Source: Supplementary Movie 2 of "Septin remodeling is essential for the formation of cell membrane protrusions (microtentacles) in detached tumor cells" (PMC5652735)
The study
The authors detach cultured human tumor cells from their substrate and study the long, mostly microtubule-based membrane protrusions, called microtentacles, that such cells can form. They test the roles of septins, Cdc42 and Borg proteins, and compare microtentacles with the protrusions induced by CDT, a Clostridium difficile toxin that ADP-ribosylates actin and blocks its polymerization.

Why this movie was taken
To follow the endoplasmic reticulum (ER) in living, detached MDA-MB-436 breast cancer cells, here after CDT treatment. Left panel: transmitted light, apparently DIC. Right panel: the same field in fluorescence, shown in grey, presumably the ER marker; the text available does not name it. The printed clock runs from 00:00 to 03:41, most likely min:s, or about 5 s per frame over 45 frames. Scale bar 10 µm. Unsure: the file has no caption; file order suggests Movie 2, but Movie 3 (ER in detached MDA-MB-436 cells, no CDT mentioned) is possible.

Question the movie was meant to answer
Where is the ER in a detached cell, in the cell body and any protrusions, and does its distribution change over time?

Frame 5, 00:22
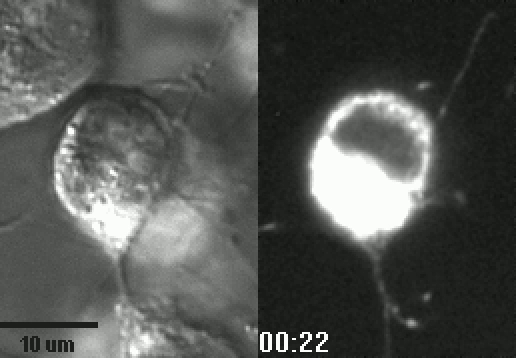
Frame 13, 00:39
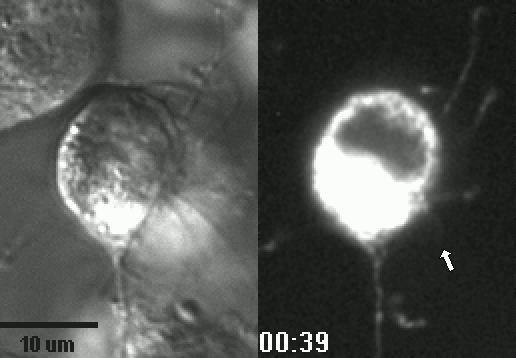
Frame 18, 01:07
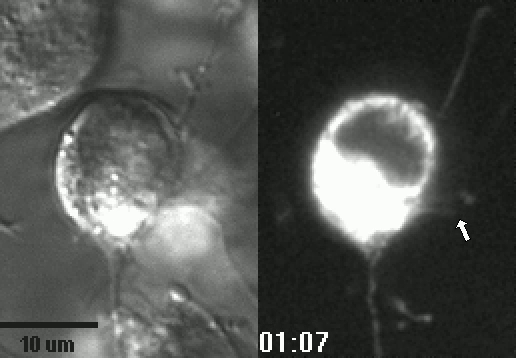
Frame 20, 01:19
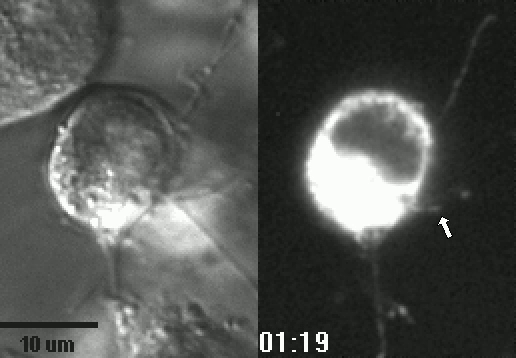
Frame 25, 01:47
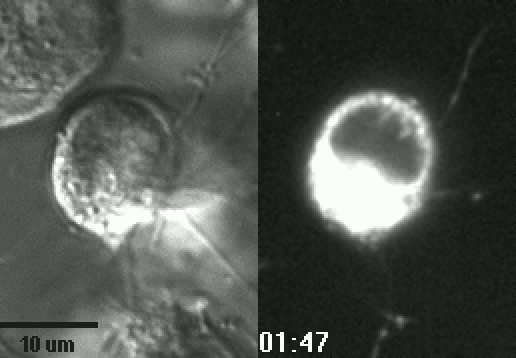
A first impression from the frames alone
Two separate protrusions may zip together, leaving the free tip of one as a stable side branch. Seen: strands converge at the stalk base by 00:22. At 00:39-00:56 the hooked process looks separate from the stalk. At 01:13 a process diverges from close to the stalk's upper part. By 01:35 the beaded branch meets the stalk far from the cell, and it moves with the stalk to the end, with a shorter free piece than earlier. Known: membrane tethers pulled from one surface can coalesce, moving a Y-shaped junction outward. Inference: two neighbouring microtentacles may have merged or adhered from base to tip, converting two processes into one forked one. The notes accept a true junction at the end but do not explain how it arose. Overlap in projection, or an original branch going in and out of focus, remains possible.

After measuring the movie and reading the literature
Two cell protrusions probably cross, mimicking a fork
In one detached tumor cell, a long stalk and a neighbouring beaded process come together once into what looks like a stable fork, but faint signal on the far side of the stalk in some frames makes a crossing more likely than two protrusions zipping into one.

Whether two protrusions share one membrane cannot be tested here: the movie is one optical plane of an ER label, and this is one event in one cell. What follows is a best guess.

Microtentacles are thin, mobile protrusions of detached tumor cells. The first reader saw a hooked, beaded process meet the main stalk and stay as a side branch, and proposed that the two had zipped together.

The meeting is real. Five of 45 frames are copies; the rest show a clear sequence. At 00:39-01:13 the beaded process runs beside the stalk as its own strand, 13-24 pixels to the right in frame 17. By 01:41 the point where it meets the stalk lies about 4 µm further out and the right-hand strand is gone, from 7.5-25 grey levels above background to 1.6-5.6. The fork then stays at nearly the same height to the end.

Two facts weaken zipping. A fork is already present in the first frames, at the same image height, and is then lost. And signal is found on the far side of the stalk. In a peak test with an empty-field null, an arm left of the junction passes in 9 of 23 later frames, a right-hand strand in 0 of 23, and the left arm is absent at four other positions on the stalk in frames 39-45, 0 of 7 each. Just before, the stalk swings right by some 20 pixels, past the place where the beaded process had been. Two swinging rods that cross do this, and their crossing point slides outward as the scissor closes.

The same test also speaks against me. Fourteen of 23 frames show no left arm above threshold, including all of frames 29-40. Left arm and upright stalk pass together in only two frames, 41 and 45. In frames 26-28, where the left arm is strongest, the upright stalk is not seen, and transmitted light in frame 28 shows the stalk slanting the same way, so that diagonal may be the stalk itself. The left arm may also be a third process.

Contact remains open. The stalk bends at the junction in frames 23-25 and the junction stays put for about 90 s. But stalk and bead move together (r=0.50, p=0.051) no better than stalk and an unconnected process (r=0.46). Stalk brightness could not show a doubled strand.

The paper uses the movie to show ER in microtentacles; Supplementary Figure 3A, apparently this cell, marks stalk and beaded process with separate arrows. The nearest known result is axon zippering, where zippers, entanglements and plain crossings are told apart. No other movie has a comparable pair. I hold crossing in projection, with or without contact, at 58% and zipping at 17%.

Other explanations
1. Zippering or membrane coalescence (17%). For: outward shift of the meeting point (and of a second fork in frames 1-4), no right strand in 23 of 23 later frames, no left arm in 14 of 23, stable position. Against: left arm in 9 of 23, clearest with the upright stalk in 41 and 45; fork present at the start and then lost; co-movement no better than an unconnected process. Doubled stalk brightness could not be tested (ratio above/below junction 0.5-2.0).
2. An original branch going in and out of focus (15%). For: same image height at start and end; focus changes in frames 24-28. Against: in frames 14-19 the process runs nearly to the cell, not to y 317.
3. An unrelated third process gives the left arm and the two only lie close (10%). For: a process is seen left of the stalk in frame 19 (x 343-351). Against: the left arm points at the junction in two separate periods.

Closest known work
Nearest: PMC5478281 (opened): axon shafts zipper and unzip with a moving vertex (about 1 µm/min); simple zippers, entangled zippers and plain crossings are distinguished. Same: moving meeting point of two thin processes. Differs: neurons on a substrate, slower. Left as new: at most one unproven case in microtentacles.
PMC8960877 (opened): filopodia sweep, bend and coil within minutes; actin-based.
PMC5762343 (opened): microtentacle dynamics and out-of-plane drift of free-floating cells; no merging in the passages returned.
PMC2757728 (opened): CDT protrusions are microtubule-based and form a meshwork; no zipping in the passages returned.
PMC8834106 (opened): microtentacle morphologies; no merging in the passages returned.
PMC5261017 (abstract only): filopodia-induced zippering between prostate cancer cells.
Two searches for coalescing membrane tethers returned nothing relevant.

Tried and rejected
Stalk intensity above versus below the junction as a test for doubled strands: 0.51-1.97, no use. Dynamic-programming stalk trace: jumps to the bead in frames 1, 5, 6 and fails in 25-28; its correlations are not used. Left-flank band: contaminated when the tracker jumps to the bead (frames 4-5, 17-22) and near the empty-field value in 41-45. First ray test: its 120° 'peaks' are the flank of the stalk or cell glow, so its per-frame z values are dropped for the peak-prominence test with an empty-field null. That test is insensitive to the stalk near its upper angle limit: the visible upright stalk scores below threshold in 43 and 44. Transmitted light does not resolve the crossing over the cell below.

